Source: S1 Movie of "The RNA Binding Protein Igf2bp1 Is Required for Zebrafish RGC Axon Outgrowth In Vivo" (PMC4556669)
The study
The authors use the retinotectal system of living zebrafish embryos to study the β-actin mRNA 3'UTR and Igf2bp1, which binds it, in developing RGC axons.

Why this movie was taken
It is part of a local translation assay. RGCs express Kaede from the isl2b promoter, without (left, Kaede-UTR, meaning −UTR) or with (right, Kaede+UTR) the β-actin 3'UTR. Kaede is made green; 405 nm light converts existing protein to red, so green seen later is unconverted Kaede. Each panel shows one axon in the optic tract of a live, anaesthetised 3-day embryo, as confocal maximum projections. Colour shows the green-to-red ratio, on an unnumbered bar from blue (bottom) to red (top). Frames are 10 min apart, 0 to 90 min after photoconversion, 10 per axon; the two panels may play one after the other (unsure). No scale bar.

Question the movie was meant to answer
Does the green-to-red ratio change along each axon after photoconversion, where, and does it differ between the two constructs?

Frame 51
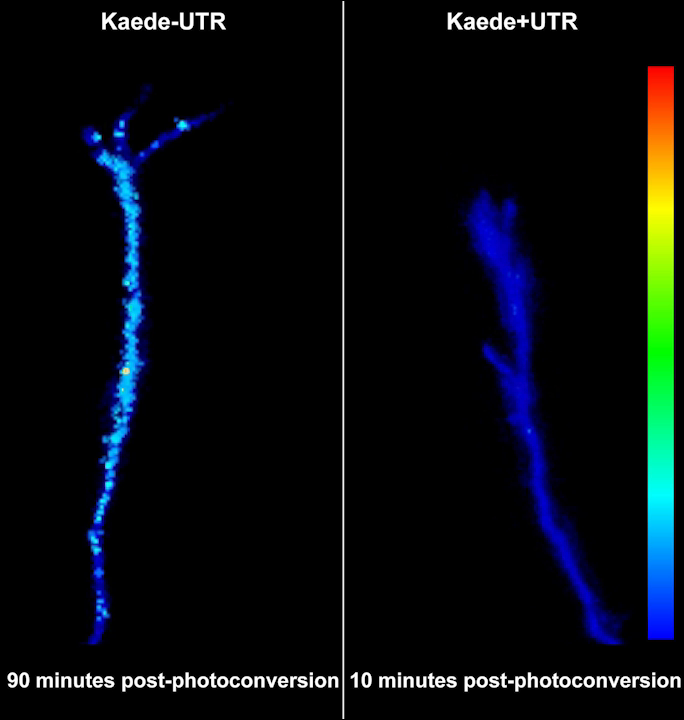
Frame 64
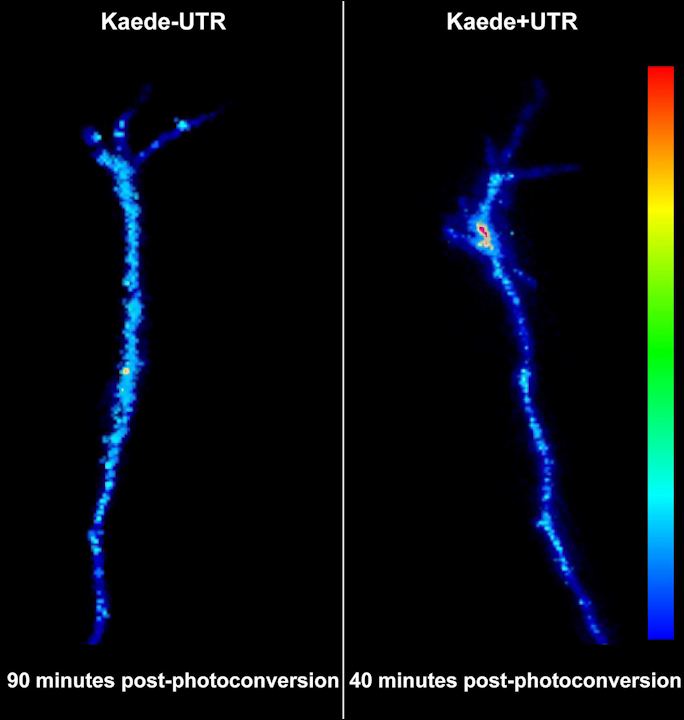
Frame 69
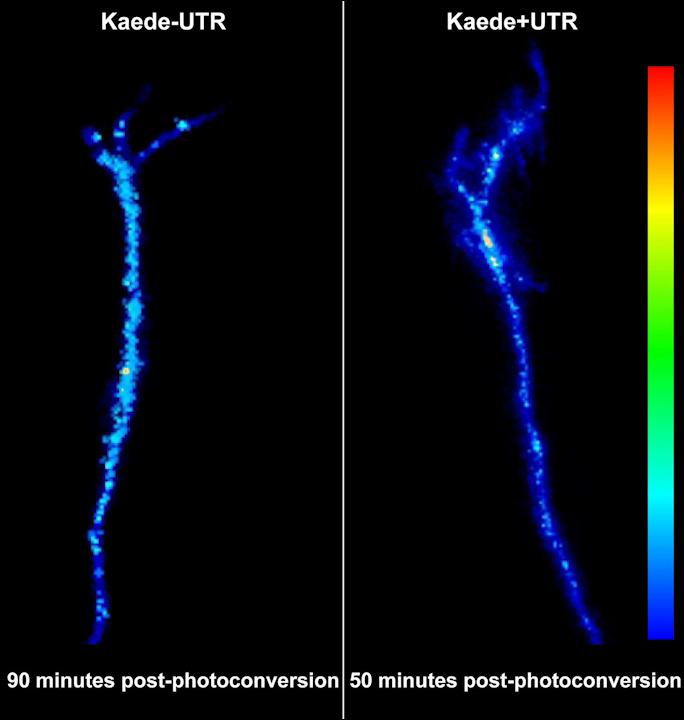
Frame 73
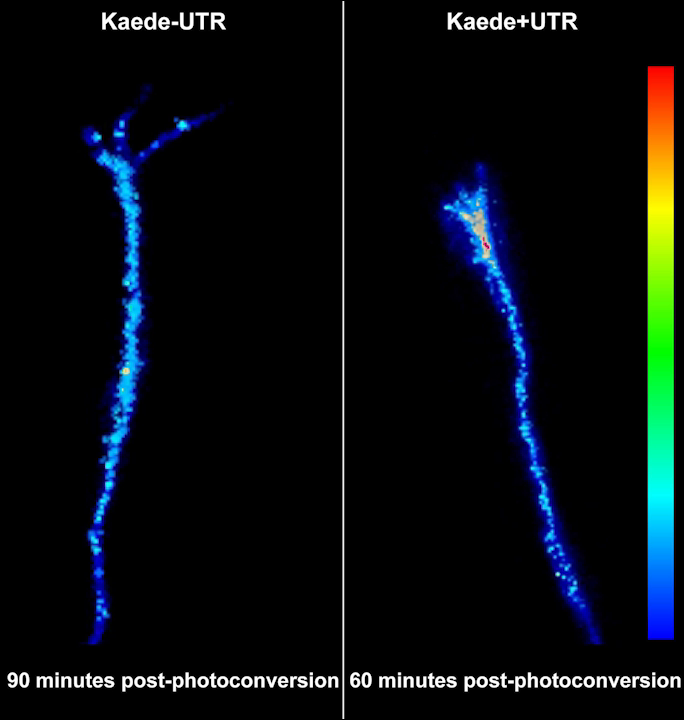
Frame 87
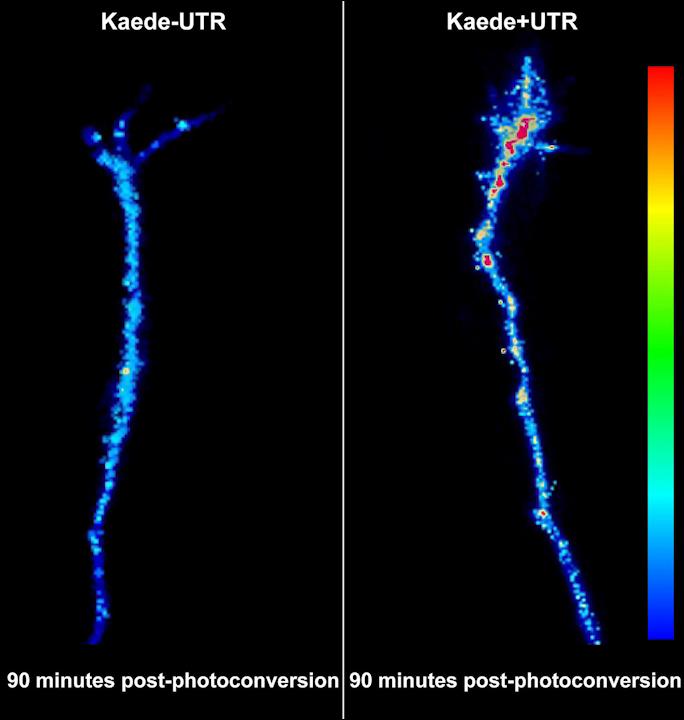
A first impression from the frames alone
A high-ratio domain stays fixed in place for about an hour while the tip is rebuilt, and high ratios reappear at the next growth cone. Seen: the hotspot appears at 30 min and keeps nearly the same position through turning, forking, full withdrawal and re-forking. At 80 min it is a row of small cores. At 90 min a remnant stays behind while separate peaks lie along the new shaft and in the new growth cone. Known: free soluble Kaede should disperse over such short distances within seconds to minutes. Inference: this could be an anchored translation site that is left behind while a new one forms ahead, or an organelle-rich or poorly diffusing compartment. Locally weak converted signal could also produce it.

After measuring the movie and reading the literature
Colour hotspot at a waiting growth cone's neck
In one zebrafish retinal axon a high green-to-red spot kept roughly its place for about an hour, but the growth cone's rear edge stayed there too, and in the last frame other beads on the axon, and one stretch of the control axon, had ratios as high as the spot left behind, so nothing shows it to be a fixed protein-making site.

What cannot be tested comes first. The separate channels at 30-80 min, Kaede mobility and a translation block are not available, and one +UTR axon is shown. Cause is therefore untested. The direct checks at 90 min went partly against a special site.

A retinal axon in the optic tract ends in a growth cone whose filopodia come and go while its palm may wait. In this axon (1 of 1) the high-ratio spot is real in the displayed pixels. It stays within about 2-3 um from 30 to 90 min while the furthest tip moves at least 8 um (scale). It is already cyan at 20 min, fades at 50 min and is three cores at 80 min. At 90 min, a single time point, a remnant lies behind new peaks.

The spot did not hold still alone. The rear edge of the growth cone stayed near it in 5 of 5 frames from 40 to 80 min. The simplest reading is a waiting growth cone's neck, later left as a bead when the cone advanced. Frame registration along the axon was weak, leaving about 1 um of doubt.

The divided ratio at the remnant is a true peak in the authors' own output: 0.087-0.089 against about 0.03-0.065 nearby. But other beads read 0.107 and 0.087, a proximal one reads 0.096, and the -UTR control shaft reaches 0.087. A value this high therefore marks neither the old growth-cone site nor the UTR. In S1 Fig the remnant is also bright in converted red, so weak red is not the cause at 90 min.

Does ratio simply follow brightness? At red beads, placed by eye, it is raised more than at shifted positions (p = 0.007), but two other matches fall short (p = 0.053; p = 0.09-0.17), and half of the warm blobs have no listed bead. Early frames give weak support. Mask subtraction from green could produce such a bias; this is inference.

The paper's group result, higher ratio in +UTR growth cones (10 against 6 axons), is not challenged. It shows the remnant in Fig 1n without discussing it. The nearest opened paper, PMC5563073, found focal nascent beta-actin at tectal branch points but no recovery in optic-tract growth cones. What would be new, an hour-long anchored site left behind, rests on one axon and is not supported.

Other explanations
1. Brightness-dependent ratio or display accounts for most of the spot (about 20%; can coexist with the stationary neck). For: a check bead test; Methods mask subtraction; S1 frames are maximum projections; S1 and S2 agree less in -UTR (Spearman 0.46 against 0.82). Against: early-frame test weak; two of three bead tests not significant.

2. Organelle-rich or slowly exchanging compartment (about 10%). For: sharp bead, ratio about 2-3x the lowest neighbours. Against: no organelle or mobility data.

3. Anchored UTR-dependent translation site left behind (about 6%). For: stays within 2-3 um; no lasting -UTR warm spot in S1. Against: cone also stationary; proximal bead 0.096 and -UTR 0.087; n = 1, no block.

4. Locally weak converted signal (about 2%). Against: red is bright at 90 min; earlier times untested.

5. Splice or drift (about 2%). Against: distinct time points; lateral shifts of a few px after 10 min.

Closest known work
Nearest opened: PMC5563073 (passages). Same: focal beta-actin reporter signal in living retinal axons, at branch points. Different: Xenopus, Venus-beta-actin FRAP, mostly in tectum, cycloheximide control. It found no reporter recovery in 10 min in optic-tract growth cones. What would be left as new is a focus persisting an hour in an optic-tract growth cone and staying behind; that is 1 axon here with cause untested.

PMC5428787 (opened in passages): cultured growth cones; baseline events mostly central, with few repeating at one place. Same: central domain. Different: no lasting hotspot.

PMC4556669 (source, opened): raised growth-cone ratio in +UTR, spot visible in Fig 1n.

Not opened, abstract only: PMC6333918 (endosomes as translation sites), PMC4350973 and PMC6139529. Two searches on pausing and left-behind beads gave no close match, which is not proof of absence.

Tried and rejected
- My first draft called the finding an artefact and said every main red bead has a warm spot. Withdrawn: 6 of 7 non-anchor beads, p = 0.053, and 9 of 18 warm blobs unmatched.
- First draft used S2 bar heights for the remnant; replaced by displayed numbers.
- Lengthwise registration: too weak.
- Blue underlay as a stand-in for red at early times: weak.
- Weak red signal as cause: rejected at 90 min only.
- -UTR counterpart in S1: cyan maximum at y 431 at 70 min moves to y 140 at 80 min, so no lasting warm spot, though S2 shows a high ratio at 90 min.

